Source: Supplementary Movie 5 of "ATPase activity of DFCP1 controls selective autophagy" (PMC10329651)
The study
The authors ask what DFCP1 does in human cell lines. DFCP1 is an endoplasmic reticulum protein that binds the lipid PtdIns3P and is widely used to mark omegasomes, the ER sites where autophagosomes form. They combine biochemistry, knockout and mutant cells, and live imaging.

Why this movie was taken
It belongs to the part on mitochondria. Living U2OS cells stably express mNeonGreen-tagged wild-type DFCP1 and a SNAP-tagged mitochondrial marker. They were treated for 18 h with 0.5 mM deferiprone (DFP), an iron chelator used to induce autophagy of mitochondria. It is a single panel showing a small cropped area. The legend does not give the colours; from the tags and appearance, green should be DFCP1 and magenta the mitochondria, with overlap looking pale or white. One frame every 2 s, 91 frames; the printed clock (min:s) runs from 00:00 to 03:00. Scale bar 1 µm according to the legend.

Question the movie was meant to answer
Where is the DFCP1 signal relative to the mitochondria, and how do the shape and position of both signals change over time?

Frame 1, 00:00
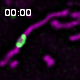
DFCP1 sits in the endoplasmic reticulum membrane and binds PtdIns3P, so it gathers where the autophagy machinery makes that lipid. In other work, these patches widen into rings called omegasomes, which cradle the growing phagophore, the membrane that closes around cargo to become an autophagosome. Here the cargo of interest is mitochondria: 18 h of iron chelation with deferiprone pushes the cell to dispose of some of them. A long mitochondrial tubule is too large to be engulfed whole, so a piece must somehow be separated first, and the movie can show whether DFCP1 marks such a place and how the mitochondrion behaves there.

Recording starts with a DFCP1 structure already assembled on one stretch of a long tubule. DFCP1 forms an incomplete ring, strongest at its two ends, where it overlaps the mitochondrial marker, and joined along one flank. The mitochondrion runs on from both ends, apparently still continuous, though its marker looks weaker inside the ring. That could mean a narrowed matrix or a segment bending out of focus; one frame cannot decide. The neighbouring tubules and short fragments carry no comparable DFCP1, so recruitment is local, probably to a site selected for mitophagy, although no phagophore marker is present to confirm it.

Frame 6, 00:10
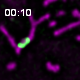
The DFCP1 site stays fastened to its mitochondrion while motors probably pull hard on the tubule around it. Within about 4 s the arm below the site sprouts a side branch that lengthens into a long thin tubule, leaving the old end as a short stub. The upper arm then branches too, as its original tip draws back. In other cells, the kinesin KIF5B pulls such tubules along microtubules (PMC7478960). DFCP1 swings and shifts with the bending mitochondrion, and both arms still meet it, so there is no visible separation yet.

The ring now reads more as a cup with a weakly coated bulge in its open side. Bright DFCP1 overlaps the mitochondrial marker along one flank. Opposite, a dim, rounded mitochondrial body protrudes, and from 00:02 it carries an even, weak DFCP1 signal with a clear outer edge, which other mitochondria lack. The authors describe the phagophore in this movie as weakly DFCP1-positive, so this is probably phagophore already lying over a mitochondrial bulge; omegasome membrane above or below focus would look similar. A neighbouring tubule appears to shed its bulbous end without detectable DFCP1, so mitochondria here may also divide independently of such sites.

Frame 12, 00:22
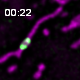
The mitochondrion straightens under tension, probably from microtubule motors, and the DFCP1 site turns with it without coming off. The upper arm loses its old tip and shoots out as one long tubule by 00:14. Below the site, the arm retracts, forks briefly and regrows in nearly the opposite direction, so by 00:16 the arms pull roughly along one line.

Between 00:16 and 00:22 the one-sided cup gives way to two DFCP1 caps, with the dim mitochondrial body between them, in line with the tubule, and weaker DFCP1 over and beside it. The length of the structure and its visible DFCP1 hardly change, so the site has probably twisted about the tubule rather than recruited more DFCP1. The weakly DFCP1-coated body seen to one side earlier would then face along the line of view, so a side bud remains possible even though it no longer sticks out; a bent segment pulled straight would look similar. The caps could mark the rim of such a bud or future cut points, but both arms still reach them and no scission is visible.

A nearby two-lobed fragment tumbles without DFCP1, so a waist alone does not appear to recruit it.

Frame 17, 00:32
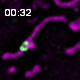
The pull on the mitochondrion eases, and the DFCP1 site becomes more compact. The lower arm, stretched until 00:24, snaps back within about 2 s, loses its side stub and buckles by 00:28. The upper arm reaches out until 00:26, then draws back and bows, as if motors had let go of its tip. As the arms slacken, the two DFCP1 caps move closer together and become a ring around a small mitochondrial core. Slackening or turning could explain the new shape, but the visible DFCP1 also falls by about a fifth from 00:22 to 00:32, so the omegasome has probably begun to constrict and lose DFCP1. Other work describes gradual constriction once the phagophore starts to extrude (PMC10761139). Both arms still reach the ring, so it has survived strong pulling and recoil without visible scission.

Meanwhile a small free mitochondrial fragment travels to the tubule, fastest after 00:26, and by 00:30 lies against it beside the DFCP1 ring. This could be docking, the start of fusion or overlap in projection. It arrived without DFCP1, so it was not released from this site during the movie. A faint DFCP1 patch appears on the same side of the ring at 00:30-00:32, perhaps the weakly marked phagophore turning into view there.

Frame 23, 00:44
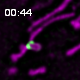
A mitochondrial body now projects sideways from the DFCP1 site, with weak DFCP1 over its outer edge, as expected if a phagophore is extending over a side bud. DFCP1 holds its compact ring until 00:38, then within about 4 s opens into a C around the base of this body. By 00:44 the body is a larger oval, and a weak DFCP1 rim joins the ends of the C around its far side. This signal is roughly ten times that on neighbouring mitochondria, so it is not marker bleed-through. The authors describe the phagophore here as weakly DFCP1-positive, which fits; there is no separate phagophore marker. The earlier ring was probably the neck seen more end-on, now swung into side view, though real outgrowth may add to the change. The visible DFCP1 also falls by nearly a third, so the omegasome keeps losing DFCP1 as the rim appears.

The docked fragment loses its separate outline by 00:40, when bright matrix marker sits at the base of the upper arm. From 00:42 a dim bump shows on the opposite side of the tubule, so the fragment may have slipped across it rather than fused into the bud.

A second tubule meets the upper arm at 00:38 but slides alongside, so that was probably only a crossing. Both arms still reach DFCP1, with no clear scission.

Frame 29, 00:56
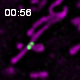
The mitochondrion now carries a distinct side bud, and DFCP1 concentrates at its base. The body stays attached while it swings and settles slightly farther from the tubule, tapering toward the DFCP1 site. From about 00:52 the DFCP1 C closes up into two compact spots on either side of this taper. A ring around the bud's neck, seen edge-on, would look like this. Visible DFCP1 falls by about a quarter as the C narrows, so turning alone does not explain the change. In other work, omegasomes constrict to one or two DFCP1 dots while the phagophore extrudes (PMC10761139). The weak rim over the bud thins but does not vanish: at 00:56 the bud still carries several times the DFCP1 of other mitochondria, so phagophore probably still covers it. The two caps I called possible cut points along the tubule at 00:22 may have flanked this neck instead.

On the opposite side, the stub rounds up and separates by 00:54, with no detectable DFCP1. It is probably the docked fragment leaving, which weakens the fusion idea. The second tubule reaches it at 00:52, then recoils and buckles, so motor pulling could have helped. The bud itself has not detached.

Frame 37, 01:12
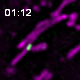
The DFCP1 assembly condenses at the base of the bud while the bud lengthens. DFCP1's two spots draw together from about 01:02 and merge into one short bar by 01:10, and visible DFCP1 falls by almost a third over the interval. A ring merely tilting, or spots blurring together, would not lose signal, so this fits a ring tightening around the neck and shedding DFCP1. Over the same seconds the bud changes from an oval to a narrower finger reaching farther from the tubule, so it may be drawn out by a pull on its tip, or simply turn to show a longer side. Weak, patchy DFCP1 persists over the bud, clearest at its tip at 01:12 and about five times the level on other mitochondria, so remnants of the weakly marked phagophore probably remain. The base still abuts DFCP1, and both arms still meet the site.

Across the tubule, the second mitochondrion reaches the free fragment around 01:02, swings away by 01:06 leaving it behind, then returns. By 01:10 the two are indistinguishable, suggesting fusion or overlap after a brief first contact. DFCP1 stays with the bud's base throughout, so these encounters apparently neither recruit nor displace it.

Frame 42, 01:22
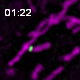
DFCP1 now sits at the junction between the parent mitochondrion and its bud, rather than on the tubule itself. At 01:12 its compact bar still overlapped the tubule's edge. By 01:22 it is smaller, having lost about another quarter of its signal, and lies between tubule and bud. The parent runs past unbroken, which favours cutting at the bud's neck over cutting across the tubule. Matrix marker dims at the junction but still bridges it, at about two-thirds of its level in the bud, so a neck probably remains open; blur from both sides could hide a very narrow gap, and a tether could then hold the pieces together. Bud and parent have not moved apart. Weak DFCP1 still shows over the bud's outer end. The bud lengthens modestly; its waist at 01:16 vanishes by 01:18, so it was not a lasting constriction.

The second mitochondrion withdraws its tip along the upper arm from about 01:14 to 01:18, exposing a faint stub opposite DFCP1, perhaps the earlier free fragment. Matrix marker brightens on the parent there by 01:22, suggesting fusion or overlap. DFCP1 keeps its place at the bud's base throughout.

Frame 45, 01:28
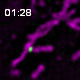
DFCP1 now behaves like a hinge between the parent mitochondrion and its bud. The bud's outer end swings around the DFCP1 spot, bends near 01:26, then straightens by 01:28 and reaches slightly farther out, while its base stays put. DFCP1 remains a compact spot against the parent's edge, and matrix marker still spans the junction at about two-thirds of its level in the bud. A thin neck would pivot this way and fits that bridge; an already severed bud tethered by the ER or another contact is less likely but could be hidden by blur, so scission remains unproven. The bud's bend comes and goes, and suggests a flexible body being tugged rather than a second cut site.

The lump opposite DFCP1 looks more like a short piece lying along the parent, which weakens the fusion idea.

Farther off, two mitochondria appear joined into one long tubule at 01:24; its lower end then recoils almost out of view by 01:28, fitting brief joining or overlap followed by release. A small faint body remains nearby, perhaps shed from one of them. None of this involves detectable DFCP1.

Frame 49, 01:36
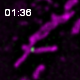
DFCP1 keeps draining from the bud's base while the bud and its parent remain coupled. The spot keeps its place at the junction but loses about a third of its signal between 01:28 and 01:36. The fading looks sudden only because the spot was too bright for the display until now; it continues a decline under way since the ring first compacted. In other work, DFCP1 leaves omegasomes as autophagosomes mature, and in this paper's starved cells the LC3-marked phagophore persists after DFCP1 has shrunk to a dot. Loss of DFCP1 here therefore fits late omegasome constriction and disassembly and need not mean that a phagophore has gone. The bud extends modestly and its matrix marker becomes more even along its length. Parent, DFCP1 and bud base shift slightly together, so a neck or tether still links them, and nothing has been released.

The second mitochondrion briefly throws its tip out beside the upper arm at 01:32, reaching the piece opposite DFCP1, then pulls it back by 01:34. The piece then projects as a stub from the parent, so it was not simply lying along it as I suggested at 01:28; attachment or overlap remains open.

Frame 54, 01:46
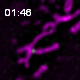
DFCP1 keeps fading at the bud's neck at a steady pace. The spot looks uneven, faintest and most spread at 01:44 and crisper at 01:46, but its total signal falls in every frame, by almost a third over the interval. The flicker is therefore probably small focus shifts on top of continuing omegasome disassembly. DFCP1 still fills the narrow junction between parent and bud. The bud's outer end bends and lifts while its base stays in place, so a fine neck or tether still holds it.

The parent is remodelled much faster. Its lower arm bends at 01:38, then sends a new branch from the bend by 01:40, leaving a persistent fork, probably drawn out by a motor. The second mitochondrion reaches down the upper arm to the stub at 01:38–01:40, then withdraws by 01:42 and rounds into a loop with that arm. The stub is left as a longer branch, apparently continuous with the parent, which revives the attachment or fusion reading. No comparable DFCP1 appears at these new branches, so branching alone does not recruit it.

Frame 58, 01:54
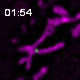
The bud shifts slightly outward without coming off, and DFCP1 moves with it. Until 01:52 the DFCP1 spot stays against the parent. By 01:54 the spot and the bud, base and tip together, have moved outward by about half a tubule's width; the parent follows only partly. The junction on the parent's side of DFCP1 dims a little, but matrix marker still bridges it, no more weakly than at 01:44. The neck may be stretched, with DFCP1 capping the bud's base, but nothing shows it parting.

DFCP1 looks dimmer at 01:52 and more compact at 01:54, yet its total signal hardly changes, so these are probably focus changes. The slow omegasome disassembly is not contradicted.

The upper arm straightens and thins as its loop narrows, suggesting tension on the parent. The loop briefly opens with a side projection at 01:52, then closes up, so it may be folded or overlapping tubules rather than a stable ring. The lower fork persists without DFCP1.

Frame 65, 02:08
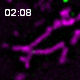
DFCP1 fades at the bud's neck while the bud remains coupled to its parent. The spot loses about two-thirds of its signal between 01:54 and 02:08, when only a faint trace remains at the junction. The outward shift I noted at 01:54 partly reverses by 01:56, so it was no separation. The steady loss fits omegasome disassembly. The bud bends and extends without leaving, so either a fine neck or a tether persists.

The upper arm narrows where it meets the looped mitochondria, and by 02:08 a small gap separates its rounded end from them. This could be division or overlapping tubules parting; no DFCP1 marks it. Beyond the loop, a thin bridge carries faint DFCP1 only at 01:56–01:58. Separate DFCP1 puncta appear near this cluster, a bright one at 02:00 and a dim one by 02:06.

A short mitochondrion, probably motor-driven, swings up to the bud's tip by 02:08. They nearly touch, but fusion is not evident.

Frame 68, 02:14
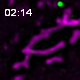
DFCP1 persists as a faint remnant at the bud's neck, so its loss has levelled off rather than finished. The parent reshapes vigorously around it without dislodging the bud, so a thin neck or tether still holds. A separate DFCP1 punctum near the upper cluster blurs at 02:10–02:12 and is compact and bright again by 02:14, probably moving through focus. The neck spot shows no such recovery, which modestly favours real omegasome disassembly.

Opposite DFCP1, the long stub collapses by 02:10 into a bright knob. At the same moment the lower fork's side prong becomes a long branch reaching about where the stub's tip had been. A piece may have passed from stub to prong by division and fusion, or one retracted while the other grew. The branch then swings down and shortens.

A thin tubule now spans the upper gap but overlaps the upper arm side by side, suggesting sliding contact more than restored continuity. The short mitochondrion leaves the bud's tip, so they did not stably fuse.

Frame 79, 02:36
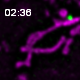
DFCP1 has almost gone from the bud's neck, yet the bud has not been released. The remnant persists until about 02:32 and is barely above background by 02:36, which further favours omegasome disassembly at this site, without a visible cargo leaving. A dim junction still lies between parent and bud, so a fine neck or a tether other than abundant DFCP1 probably holds them.

The short mitochondrion swings upright, meets the bud's tip by 02:26 and stays in contact for at least 8 s, forming first a loop and then a hairpin, before separating by 02:36. This was brief contact, perhaps kiss-and-run fusion. The knob opposite the bud nearly detaches at 02:24–02:28, then reconnects or overlaps again.

In the upper cluster, a projection rounds into a ring-like body by 02:32 and stands apart as a sphere by 02:36. A bright DFCP1 punctum then sits between sphere and tubule, but at 02:32 it was still farther off while the base was already narrowing. It, or another punctum, probably arrived during or after separation, so a role in cutting is unproven.

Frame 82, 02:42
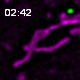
The sphere beside the upper cluster rejoins its tubule, so the separation I described at 02:36 was not a lasting release. A faint bridge links them by 02:38, the sphere opens into a hook by 02:40, and only a short knob projects from the tubule at 02:42. A thin or out-of-focus connection may have persisted throughout, although rapid refusion is also possible. The DFCP1 punctum blurs, then brightens again as it moves clear of both mitochondrial parts. This argues against a stable division site there; its presence at 02:36 was probably a passing contact.

At the original site, DFCP1 stays near background, yet the bud's base keeps its place beside the parent while its outer end straightens. The dim junction still cannot distinguish a fine neck from a tether. The short mitochondrion withdraws by 02:40 without taking the bud along. The parent's lower arm smooths its sharp bend and extends slightly, probably under motor pull, again without displacing the bud.

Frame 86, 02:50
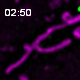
The bud has survived DFCP1's departure and now looks reconnected to its parent. The last pale trace of DFCP1 at the neck is seen at 02:44 and is lost in background afterwards. From 02:46 the bud's base curves up against the parent, and by 02:50 the matrix marker runs around that bend with little of the earlier dim gap. This favours a neck that was never cut, or one that refused, over a severed bud held by a tether, though tight contact would look similar. Omegasome disassembly here therefore probably did not follow cargo release.

The upper arm's loop collapses into one slim tubule by 02:50, while the lower arm draws back slightly and then shoots outward after 02:46. Both changes fit a renewed motor pull straightening the parent, which carries the bud along.

In the upper cluster, the knob curls into a ring-like hook by 02:44 and stays attached. The DFCP1 punctum moves away as this happens, so it is not needed to keep that curl in place.

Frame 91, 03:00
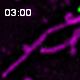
The bud finally comes away from its parent, near the neck where DFCP1 had gathered. Its base still meets the parent at 02:58, but by 03:00 it ends as a rounded tip across a clear dark gap. The parent runs past unbroken, so the break is at the bud's base rather than across the tubule. Matrix marker bridged the junction until 02:58, which favours a late cut; earlier scission hidden by close contact, with a tether now letting go, remains possible.

A faint DFCP1 spot reappears at the inner bend of the bud's base from 02:52 to 02:58 and is still beside the bud's new end at 03:00. It could be the last of the omegasome or a new arrival. The bulk of DFCP1 had gone nearly a minute before release, so abundant DFCP1 is not needed at the moment of cutting; it may mark or prepare the site.

At 02:56 a neighbouring mitochondrion extends down and meets the bud's outer end, which stays in contact, so its pull may have helped. Fusion or overlap remains open. The authors interpret the movie as engulfment of a mitochondrial piece. The absence of a DFCP1 coat does not exclude a phagophore here, but neither closure nor lysosomal delivery is shown.

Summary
DFCP1 is an ER protein that gathers where PtdIns3P is made. In other work, it marks omegasomes, where phagophores form around cargo. Here, after iron chelation, an assembled DFCP1 structure sits on one long mitochondrial tubule at 00:00. A weaker DFCP1 coat covers a mitochondrial bulge on one side of it from 00:02. The structure survives strong, probably motor-driven, pulling and recoil while it turns from cup to paired caps to compact ring (00:32). By 00:44 it is a C around the base of a side bud, with a weak DFCP1 rim over the bud. The authors call this weak signal the phagophore and the event engulfment of a mitochondrial piece.

DFCP1 then condenses to two spots (about 00:52), one bar (01:10) and one dot at the neck. Its visible signal falls steadily from about 00:22, to about half by 00:44 and under 3% by 02:08, with traces to the end. The bud lengthens into a finger but matrix marker bridges the neck until 02:58. By 03:00 a clear gap separates them, while the parent runs past unbroken.

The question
DFCP1 is local: bright on one stretch of mitochondrion (00:00), then at the base of a side bud (00:44) and in the narrow junction between bud and parent (01:22, 01:36), always moving with the mitochondrion. Weak DFCP1 also outlines the bud, strongest around 00:40–00:54 and still several times the level on other mitochondria at 01:22. The bright structure shrinks from ring to C to spots to dot and fades. The bud grows from a small oval to a long tubule, roughly doubling its reach between 00:56 and 02:00, and is separate by 03:00.

Shrinkage with steady loss of signal fits omegasome constriction better than a ring merely tilting. The movie cannot prove phagophore closure, when scission occurs within the limits of blur, or whether DFCP1 causes it, because this is one site in one projected view without ER, phagophore or fission markers.

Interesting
1. DFCP1 constricts and is nearly gone well before the bud separates. Other work links the ATPase activity of DFCP1 to constriction of large omegasomes and to mitophagy (PMC10761139), so it may narrow a neck that other proteins cut, or the later break may be unrelated. I am confident of the order, not the cause. Imaging DRP1 alongside, and comparing DFCP1 knockout or ATPase mutants over many sites, would test this.

2. The bud loses its weak DFCP1 coat gradually. That is expected even if engulfment succeeds: in the paper's starved cells (Supplementary Movie 3), the LC3-marked phagophore persists after DFCP1 has shrunk to a dot. More puzzling is that the bud then elongates into an ordinary-looking tubule still bridged to its parent, which could mean an open phagophore or an abandoned attempt. Confidence is low. LC3 or WIPI2 markers, fast volumetric imaging and a lysosomal mitophagy reporter could decide.

3. DFCP1 holds its place through violent stretching, while nearby branches and apparent divisions lack it. This suggests firm ER–mitochondrion anchoring at a selected site. I am fairly sure of the persistence, less so of the tether. An ER marker, microtubule depolymerisation and acute VPS34 inhibition would test it.

